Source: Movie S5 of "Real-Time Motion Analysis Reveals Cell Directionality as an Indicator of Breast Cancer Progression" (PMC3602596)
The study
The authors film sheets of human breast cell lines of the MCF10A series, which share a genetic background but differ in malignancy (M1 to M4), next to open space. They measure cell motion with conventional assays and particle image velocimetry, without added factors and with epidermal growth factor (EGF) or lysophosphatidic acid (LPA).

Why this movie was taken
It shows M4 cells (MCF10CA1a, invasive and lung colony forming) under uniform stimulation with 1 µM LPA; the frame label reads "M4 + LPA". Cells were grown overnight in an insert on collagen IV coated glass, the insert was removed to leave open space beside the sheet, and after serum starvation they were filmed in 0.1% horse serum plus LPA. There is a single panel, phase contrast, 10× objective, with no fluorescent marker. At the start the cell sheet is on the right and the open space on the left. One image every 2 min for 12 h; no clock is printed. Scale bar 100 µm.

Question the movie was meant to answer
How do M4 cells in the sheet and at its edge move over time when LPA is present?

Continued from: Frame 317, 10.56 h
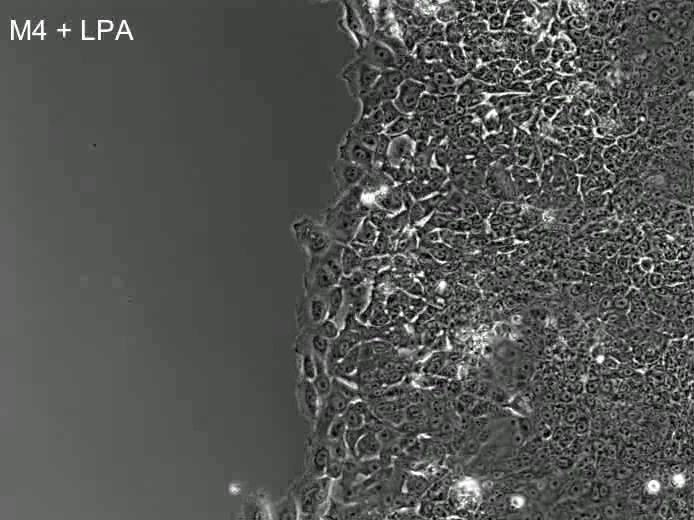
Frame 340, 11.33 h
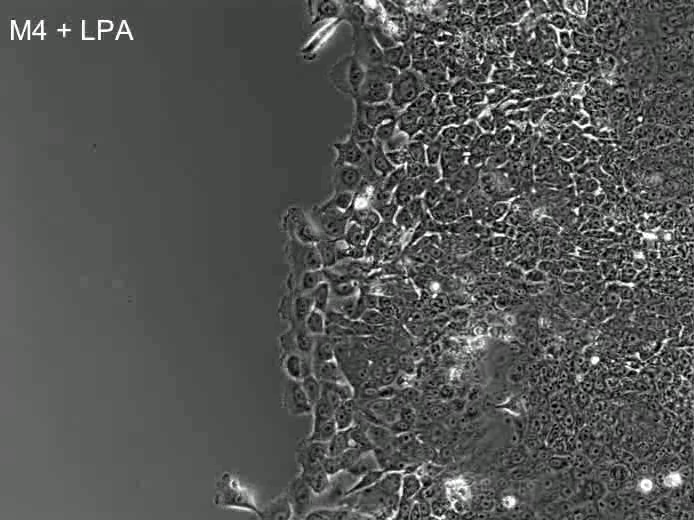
The M4 sheet remains connected but its front becomes more uneven: the middle advances roughly twice as far as the clumps behind it, while a smooth concave arc in the upper margin barely moves. A flat lamella broadens just above that arc, fitting local protrusion beside a restrained, perhaps tensed edge.

At the topmost margin, a cell again draws out into a stiff-looking, raised spindle from about 10.83 h, lengthening through 11.33 h. At the lowest margin another cell pushes well ahead, broadening over a narrow neck with a bright, taut-looking rear edge. Both appear still tethered, so they look like leaders pulling against neighbours rather than escapees. Long bright cords form behind the lower one, probably as followers are stretched or contract.

The upper long cord breaks into several strands and then a polygonal net after 10.83 h. Deep in the sheet, a ringed cell becomes the centre of a star of bright borders around 11.06–11.20 h, which disperses by 11.33 h. This favours transient contraction, though without traceable daughters division remains possible.

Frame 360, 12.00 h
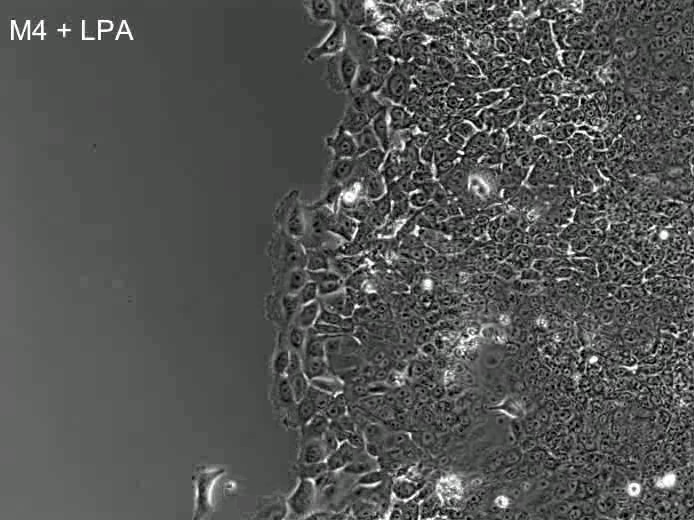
An M4 cell at the lowest margin now appears to leave the sheet, the first likely escape in this movie. It holds a thin tail to its neighbours through about 11.70 h, then pulls the tail in within one frame, about 2 min, and becomes an arched cell separated by bare matrix. Forward traction probably broke its last contact, so my reading of a tethered leader held only until then. The small round body beside it is the speck that has lain on the matrix from the start; the cell crawled over it and left it in place. A link outside the field cannot be excluded.

The topmost spindle instead swings back, shortens and flattens along the margin from 11.57 h, again losing grip while its contacts hold, and by 12.00 h its cell has begun another short spike. The rest of the front stays connected and gains about 10–25 µm, with clumps behind moving about 10 µm; the upper concave arc advances again, so its restraint was temporary.

Deeper in, the follower that had flattened into a pale disc, traceable ever since as a granular patch, rises into a bright cell with an inner ring by 11.67–11.77 h and persists, so it had not lysed. Repeated contraction, a vacuole or engulfment could explain it, and no daughters appear. Nearby borders regroup into a coarser web.

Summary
The M4 cells form a connected sheet that crawls onto collagen IV after losing its confining wall. Flat margin cells lead, and followers come along through their own crawling, junctional pull or relief of crowding. Over 12 h the edge advances roughly 300–410 µm, furthest in the middle, slowing slightly from about 35 to 27 µm/h. A clump behind the lower front travels about 270 µm, slowing from about 30 to 15 µm/h, so outer rows stretch and their cells enlarge.

Bright borders, present in patches from the start, shift, break up and re-form. In the upper half they spread deeper into the sheet over the first 9 h; behind the lower front they flare mainly around 9.5–10.4 h. This probably reflects intermittent contraction and partial loosening, with enough adhesion left to transmit motion. Two margin cells divide, at about 7.3 and 10.3 h. Late on, the front becomes uneven: leaders repeatedly extend and retract, and one cell apparently detaches at about 11.7 h.

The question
With LPA present, M4 cells move mainly as a cohesive, outward-moving sheet. Edge cells go fastest and followers progressively lag, as the 0.00, 4.68, 6.99, 9.53 and 12.00 h frames show. The edge stays nearly straight for about 6 h, with individual protrusions and arcs coming and going, and roughens late. Single-cell departure is rare: one likely case, with a link outside the field not excluded.

In the study's untreated M4 movie the edge advances less, a median of about 270 against 385 µm, mainly because it gains under half as much in the first 6 h; later the two match. Its front is far more ragged, with fingers, deep bays and thinly tethered leaders. LPA thus probably speeds the early advance and keeps the front more even. This is one field of each, and the untreated sheet already began more ragged, so the comparison is suggestive. Neither movie reveals forces or signalling.

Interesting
First, the web of bright borders appears and dissolves at shifting sites without tearing the sheet. It could mark contraction pulses that open junctions and let them reseal. Untreated M4 cells show such borders even more widely from the start, so LPA is not needed for them. The remodelling is clear, its cause uncertain. Imaging myosin and E-cadherin with traction forces, with and without ROCK inhibition, would test this.

Second, one follower alternates between a ringed body and a pale, spread form. Its ring first encloses two partitioned bodies, by 7.2 h a much larger cell surrounds it, and after flattening near 9.1 h it stays traceable until it brightens again at 11.7 h, which argues against lysis. Engulfment, a vacuole or repeated contraction remain possible; LPA promotes cell-in-cell invasion in detached MCF10A cells [PMC4091095], so engulfment deserves testing. I am fairly sure of its identity, not of its nature. Membrane and nuclear labels with a viability dye would help.

Third, margin cells divide and respread without halting the front, and flat neighbours pass a probably dying cell. Both divisions are clear; the death is likely. Mitosis and caspase reporters, with local front speed, could test whether such events alter migration.

